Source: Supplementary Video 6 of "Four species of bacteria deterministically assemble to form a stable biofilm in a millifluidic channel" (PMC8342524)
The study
The authors grow four bacterial species (Bacillus thuringiensis, Pseudomonas fluorescens, Kocuria varians and Rhodocyclus sp.), alone and in every combination, in a millifluidic channel of PDMS and glass (1 mm x 1 mm x 30 mm) under constant flow of medium (1 mL/h, 30 °C), and follow them by time-lapse microscopy.

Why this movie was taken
It is the single-species case for Kocuria varians (strain CCL56, isolated from a milk pasteurization line), for comparison with mixed communities. Cells were injected and left to settle for 1 h 30 before flow began. Single panel, transmitted light, no fluorescent label, 20x objective focused on the bottom surface of the channel. Contrast comes from the cells; the authors use light attenuation as a measure of biomass. The legend gives 2 frames per hour over 36 h, played at 5 fps; field about 330 x 440 µm. No printed clock or scale bar is visible in the first and last frames.

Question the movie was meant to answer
How does this species occupy the channel surface over time when no other species is present?

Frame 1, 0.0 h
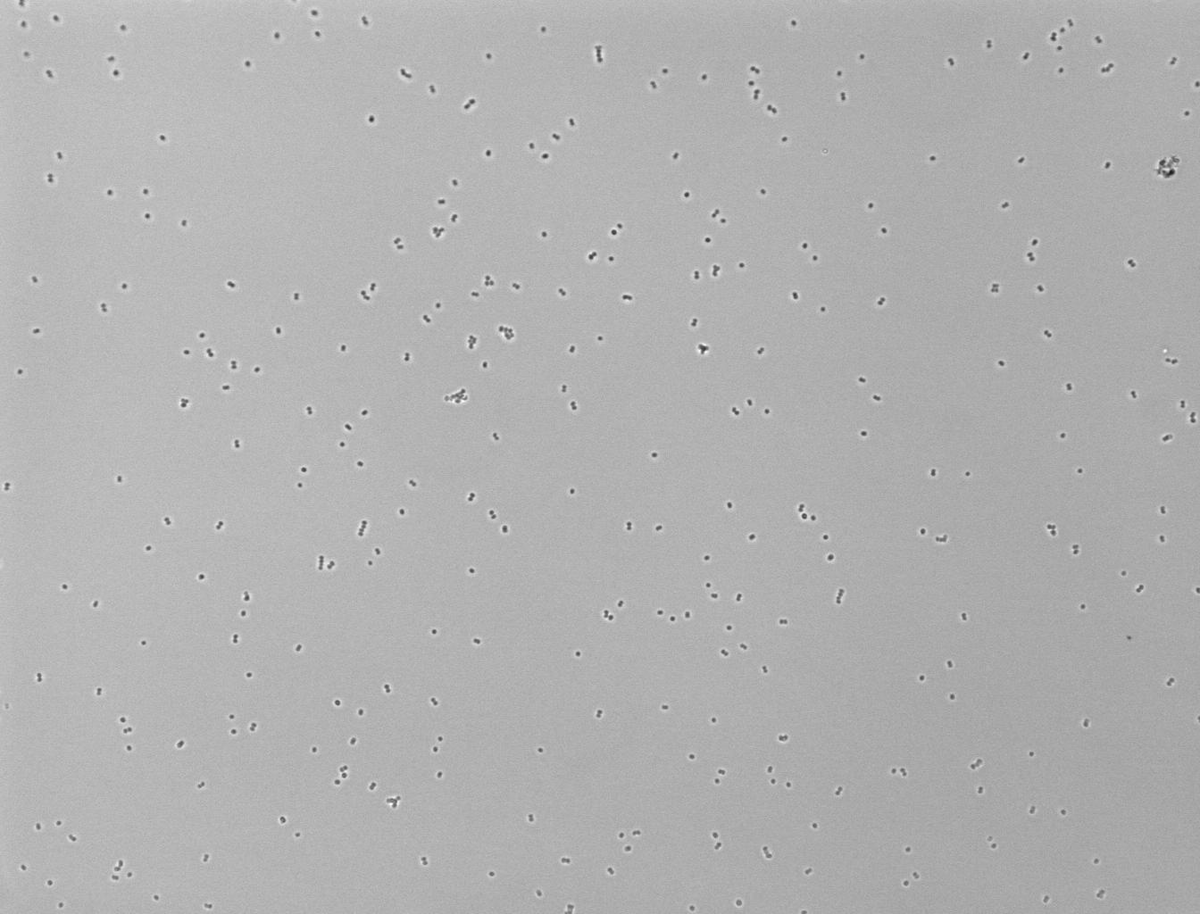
The colonisers here are Kocuria varians, Gram-positive actinobacterial cocci with no flagella. In related cocci, successive division planes lie at angles to one another and daughters often stay joined by wall material, giving pairs, tetrads and packets. Without swimming, such a cell reaches the floor by sedimentation and diffusion, then holds on through surface adhesins and wall interactions. The medium supplies nutrients and oxygen and, at this flow rate, renews the channel volume in roughly two minutes, far faster than cells divide. Lasting occupation must therefore come from attached cells that grow in place, or from cells that detach and re-settle. Shear at the wall should be gentle. The experiment asks how far this species covers the surface without partners that might help or exclude it.

At present the population is a sparse founder layer. A few hundred single cocci and small groups lie scattered, sharply focused at the floor and separated by mostly bare surface. Many are doublets, with a few short chains and tetrad-like groups, so daughters remain attached after division. The few clumps of about ten or more cells probably settled as ready-made aggregates. Nothing yet resembles a biofilm, and one frame cannot show which founders are viable or firmly attached.

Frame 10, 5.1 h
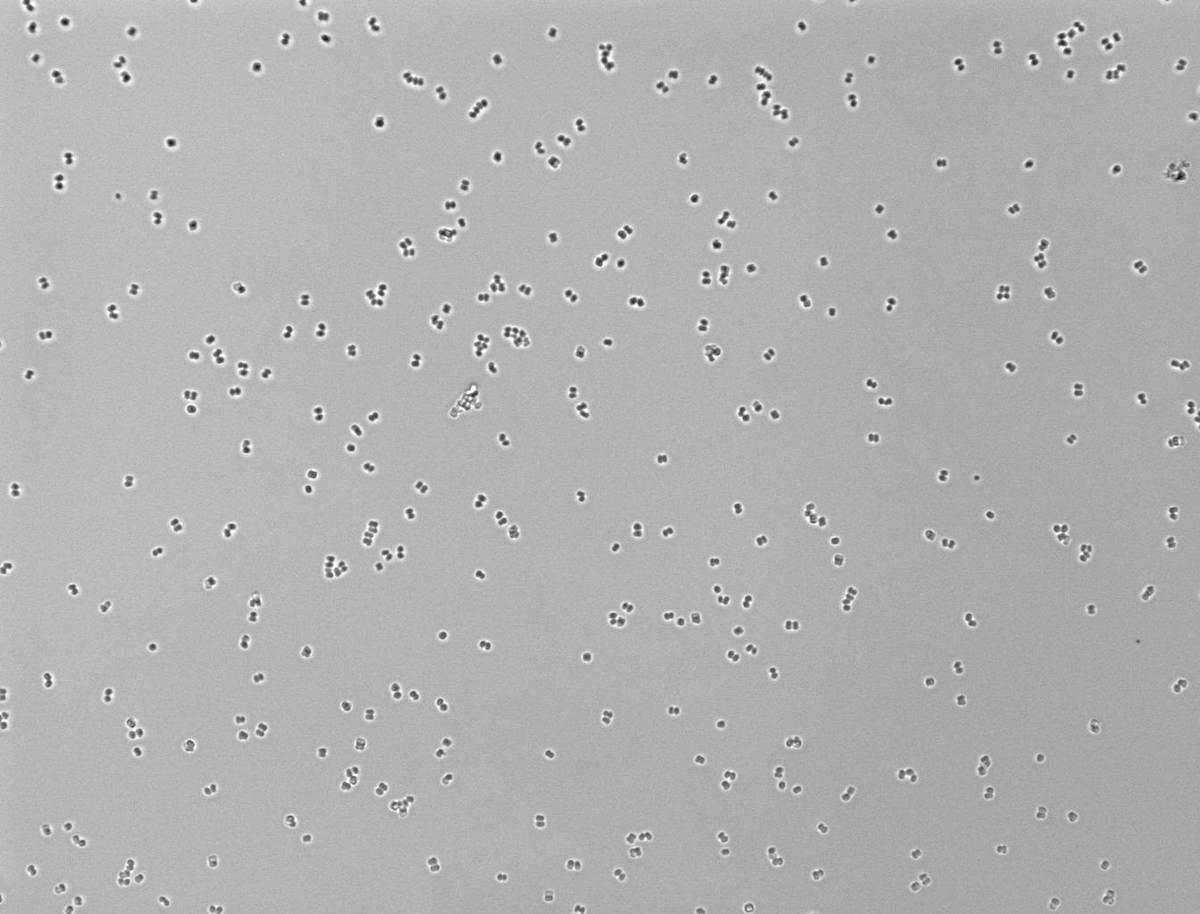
The founders are growing in place from the outset, without migrating. Nearly all keep their original positions relative to one another, and only about 1% are lost, so flow has not swept the layer away and the cells are firmly held. I see no clear lag: doublets become easier to see within the first half hour, sister centres move apart from about 1.5 to 1.8 µm by 2.3 h and to about 2.2 µm by 5.1 h, and the typical packet's dark footprint roughly doubles. Many former singles become doublets, while others turn squarish or tetrad-like. Focus alone cannot explain this, because a very few small dots stay the same size beside swelling neighbours; these are probably dormant or dead cells, or debris.

Plate counts of this strain on steel rise only after a fitted lag of about 3 h [PMC8650569]. Sisters that grow and divide without separating would still count as one colony, which might hide early growth, although the surface and handling differ. At this resolution much of the gain looks like cell volume, with about one visible division, and hidden septa cannot be excluded.

Some packets now have bright, blurred centres, suggesting that daughters lie above the floor, and the elongated central clump turned in its first half hour. Arrivals and losses are minor: occupancy rises through attached growth, and about 94% of the surface remains bare.

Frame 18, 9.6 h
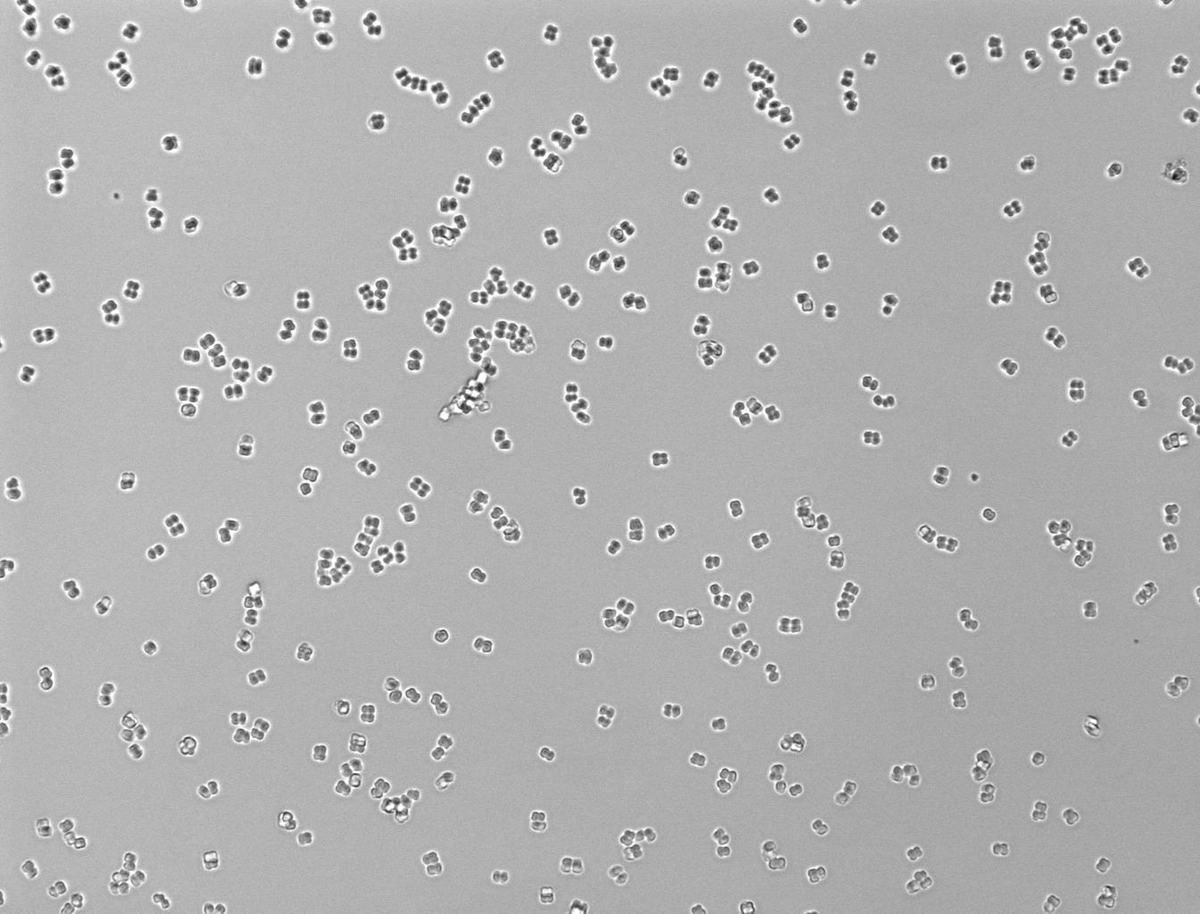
Founders are turning into tetrads, and the new division plane falls at about a right angle to the first: many doublets have become four-lobed groups in exactly the same place. Daughters neither separate nor spread, so each founder is building a compact packet, probably because wall material between sisters is not fully cleaved.

Growth is steady, with no burst. Packet footprints have about doubled since 5.1 h; if packets thicken in proportion, their volume rises nearly threefold, a doubling time of about three hours. The lobes are now clearly wider than the founding cocci were, so each may already be divided by septa too fine to see, and counting lobes would underestimate divisions. With cells this sparse and medium constantly renewed, nutrient shortage seems an unlikely limit.

Some packets look bright-centred or boxy, consistent with cells stacking or tilting off the floor, so outlines will increasingly underestimate biomass. The elongated central aggregate has extended until it meets its neighbours, and a few nearby packets also touch. Elsewhere positions hold, and I see no clear wave of detachment or new settlement. At least two isolated dots still do not grow, but another small one has begun to swell slowly, so some founders simply start late. Nearly nine-tenths of the floor remains bare.

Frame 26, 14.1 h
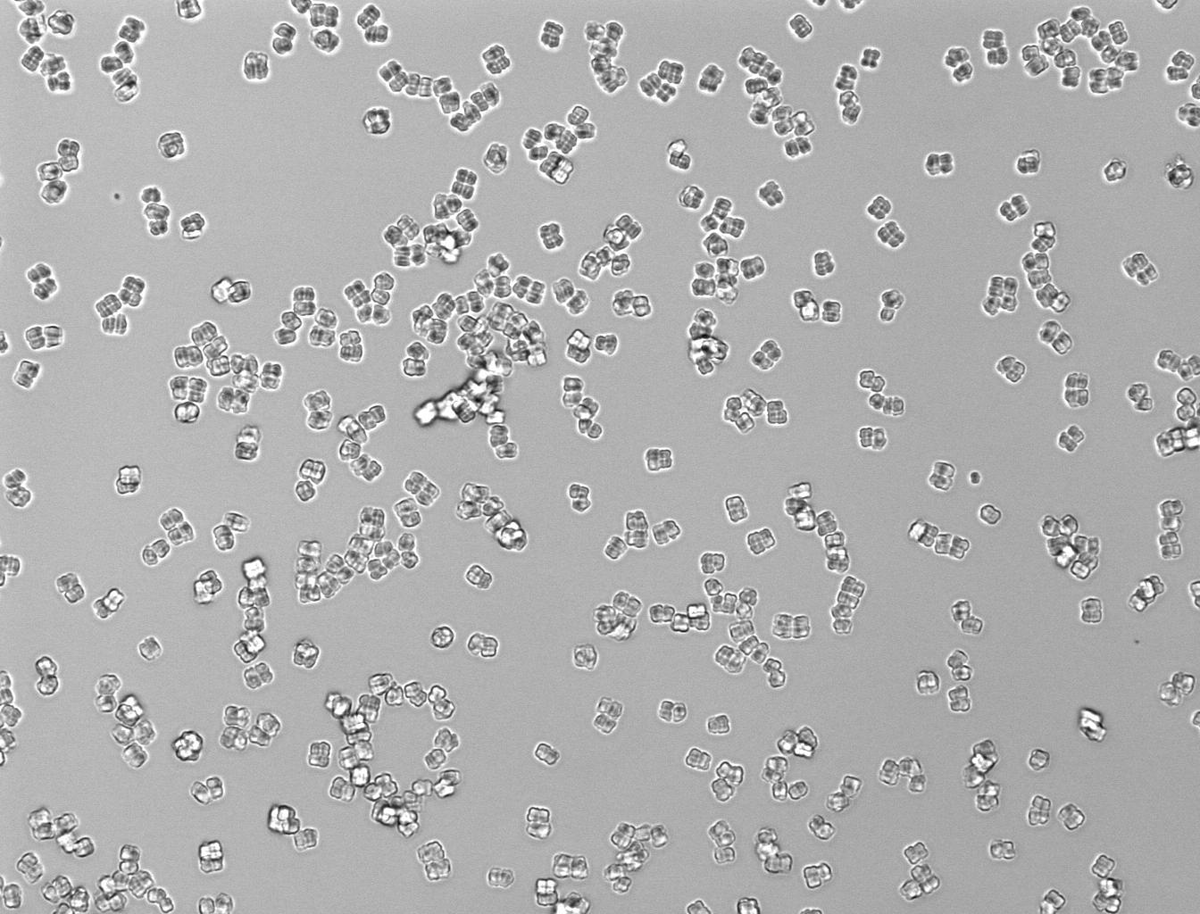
The tetrads are becoming cuboidal packets: sister cells stay joined while they grow and divide again. Many four-lobed groups now show extra internal seams and straight-sided, boxy outlines, some as double blocks, still at their founders' sites. The seams show that what looked like large single cells are compartments already being subdivided. Typical packets have widened by about 40%, doubling their footprint; if they thickened equally their volume nearly tripled, about one and a half doublings. That continues the earlier pace without clear acceleration.

Some divisions probably now use a third plane, stacking daughters off the floor. The strongly refracting, blurred blocks, especially in the central aggregate, support this; tilting could contribute, but a focus shift alone would not spare the flatter neighbours beside them.

Growing packets have also bridged short gaps into chains, clusters and a ring around bare floor. These mergers follow founder spacing, with no sign of cells migrating together. Growth is uneven: a late-starting dot has only now become a small packet, and at least two dots remain inert. I see no obvious wave of detachment or resettlement, and about three-quarters of the floor remains open.

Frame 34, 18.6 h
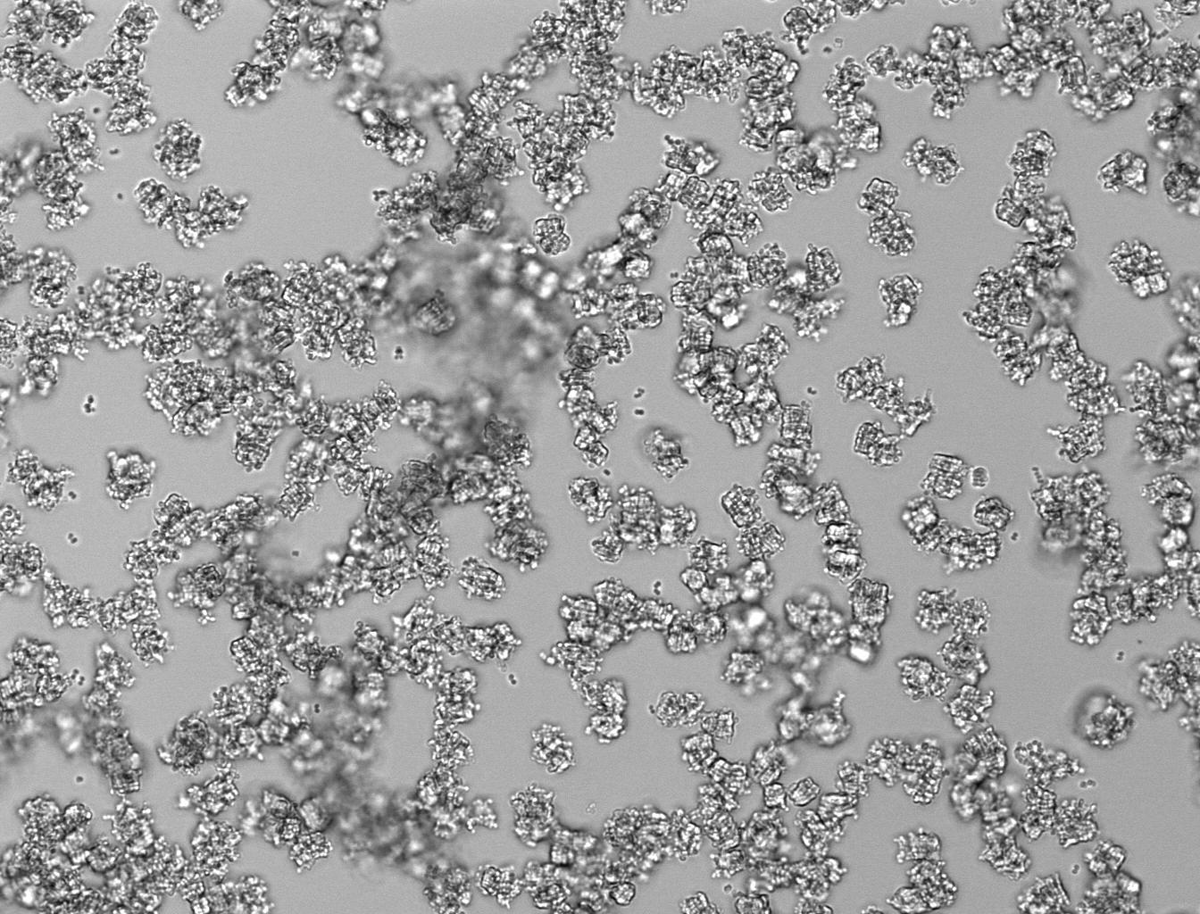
The packets are bursting open: smooth blocks become rough, granular masses with individual cocci jutting from their edges. Roughening began around 16 h, not only at the central clusters, and was widespread by 18 h. Packets that stay isolated have widened by about 70%, so footprints nearly tripled and now double in about three hours instead of more than four. Looser packing probably supplies part of that gain, so faster growth is possible but not shown. The simplest reading is that the seamed compartments had already divided into many small cocci, whose shared walls are now splitting.

Neighbouring packets have joined into a branching network. In the crowded centre, joined chains lifted out of focus while nearby packets stayed sharp. Expansion against anchored neighbours probably buckled them upward; flow may add drag. Open floor has shrunk from about three-quarters to two-fifths of the field.

New doublets and tiny groups dot that floor, the first clear sign of shedding and re-settlement, though their source is unseen. The first I find landed at about 16.3 h, as packets began to roughen, and more followed from 18 h. That timing favours bursting packets as the source. The early arrival is still a doublet two hours later, so settling does not guarantee prompt multiplication.

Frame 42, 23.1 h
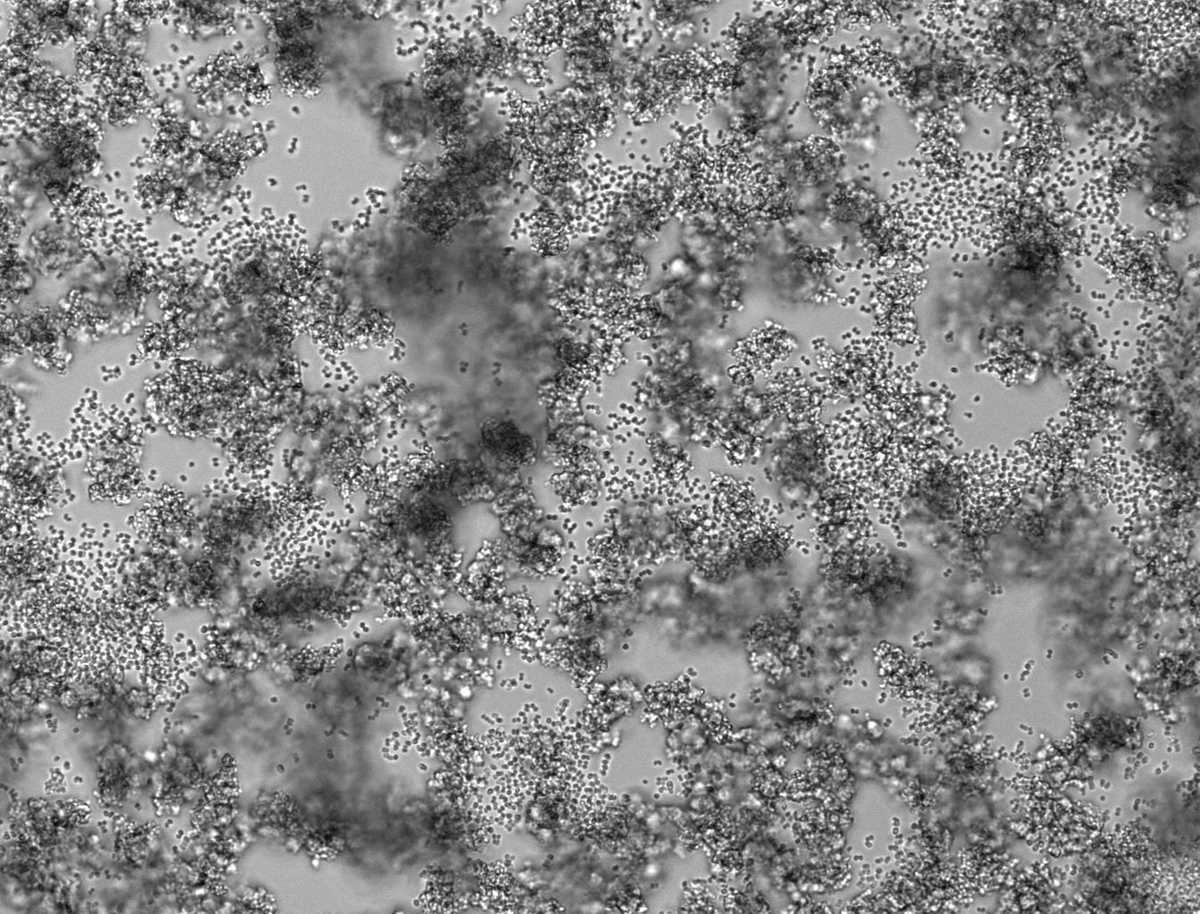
Cocci now occupy the surface in two ways: packets keep thickening, while separated cells carpet the floor between them. Loose singles and doublets were sparse until about 20 h; the first carpets were visible by 20.8 h and most gaps were filling after 21.4 h. In one gap beside the central mass, about ten cells at 19.7 h became roughly ninety by 23.1 h, a net doubling about every hour.

Division on open floor does not account for this. Groups that can be followed there barely grow: one cluster of three or four holds nearly the same number for almost three hours, and chains and doublets elsewhere also change little while new doublets appear beside them. Shed or re-settled cells therefore probably supply much of the increase. The carpets are densest against packet edges, and some packets have loosened into individual cocci, which favours local release over supply from upstream, though drifting cells may seed the more isolated doublets. Wall hydrolases cutting the links between sisters could explain the switch, but this movie cannot show them.

Overhead, the raised masses have darkened and broadened, consistent with more light-attenuating biomass, though defocus contributes. Sharp cocci now lie beneath the central mass, confirming that it arches over colonisable floor. Coverage is still incomplete, with roughly a sixth of the field bare.

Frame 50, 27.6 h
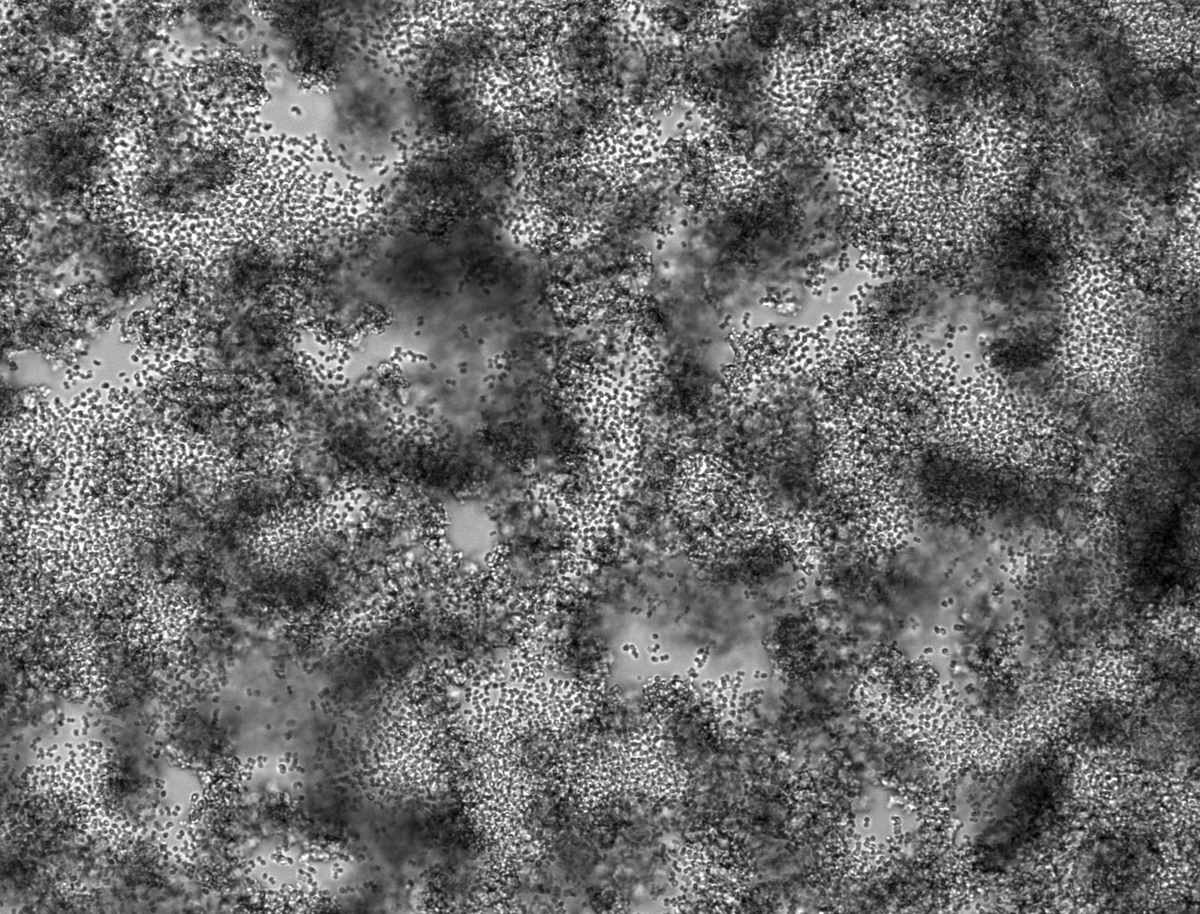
Separated cocci are now closing most of the remaining floor, mainly by extending carpets from packet edges. Large gaps shrink inward as their margins fill with tightly spaced cells, consistent with continued division plus local shedding. Cells in the middle of gaps contribute little. Several shift or vanish: one loose group of about ten cells sits in the uppermost gap at 24.8 h and is gone by 25.3 h. Yet a doublet in the same gap keeps its place throughout and gains at most one cell. Such isolates may divide slowly or lose their daughters to the flow, so weak attachment is only part of the reason. The small ring-enclosed patch near the central mass stays almost bare, which also argues against uniform seeding from the medium.

The overlying biomass thickens but is not fixed. Dark masses appeared over one region by 25.3 h and largely cleared by 27 h, so some suspended material probably drifted or swung with the flow. After 25.9 h, a clump occupied a formerly open gap, and a broad, strongly attenuating mass spread along one side and persisted. Collapse of overhanging biofilm or arrival of detached clumps explains such abrupt changes better than division alone. Bare floor has fallen to about a twentieth of the field.

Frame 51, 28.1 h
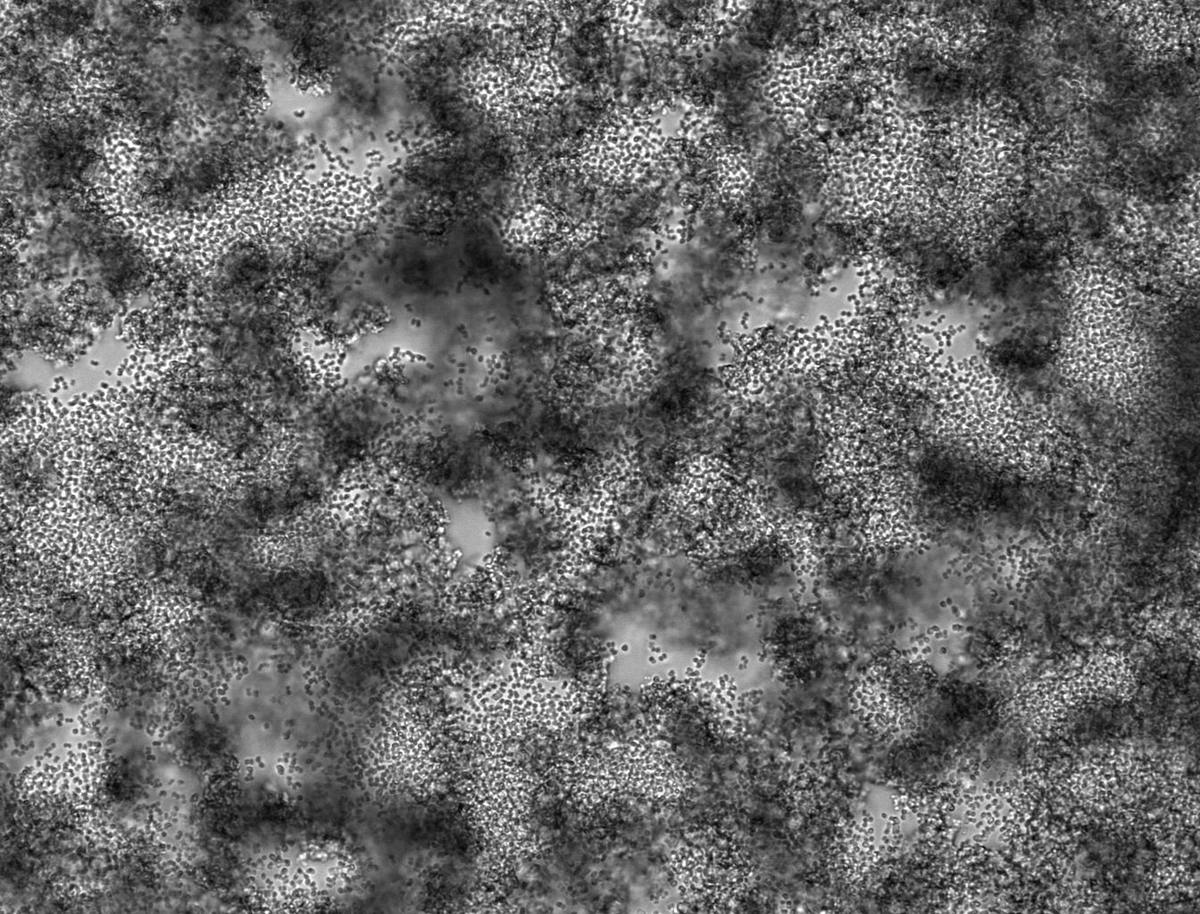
The overlying biomass is moving faster than the floor population grows, so this half hour is mainly redistribution. A dense mass no longer covers one lower corner and a similar one now shades a nearby carpet that was clear before. The mass probably swung or slid some tens of micrometres, although loss of one clump and arrival of another would look the same. Where it cleared, a loose carpet of separate cocci is visible, so cells live beneath the overhang. Other regions, including part of the central carpet, have also become shaded, while the broad side mass has lightened slightly. Local attenuation therefore tracks drifting material as well as growth.

On the floor, carpet margins advance modestly, and one small lower gap is now largely filled with cocci. In the middle of another gap, one small group holds its place with about the same cell number, while neighbouring doublets leave or appear. This supports weak holding there. The enclosed patch remains bare.

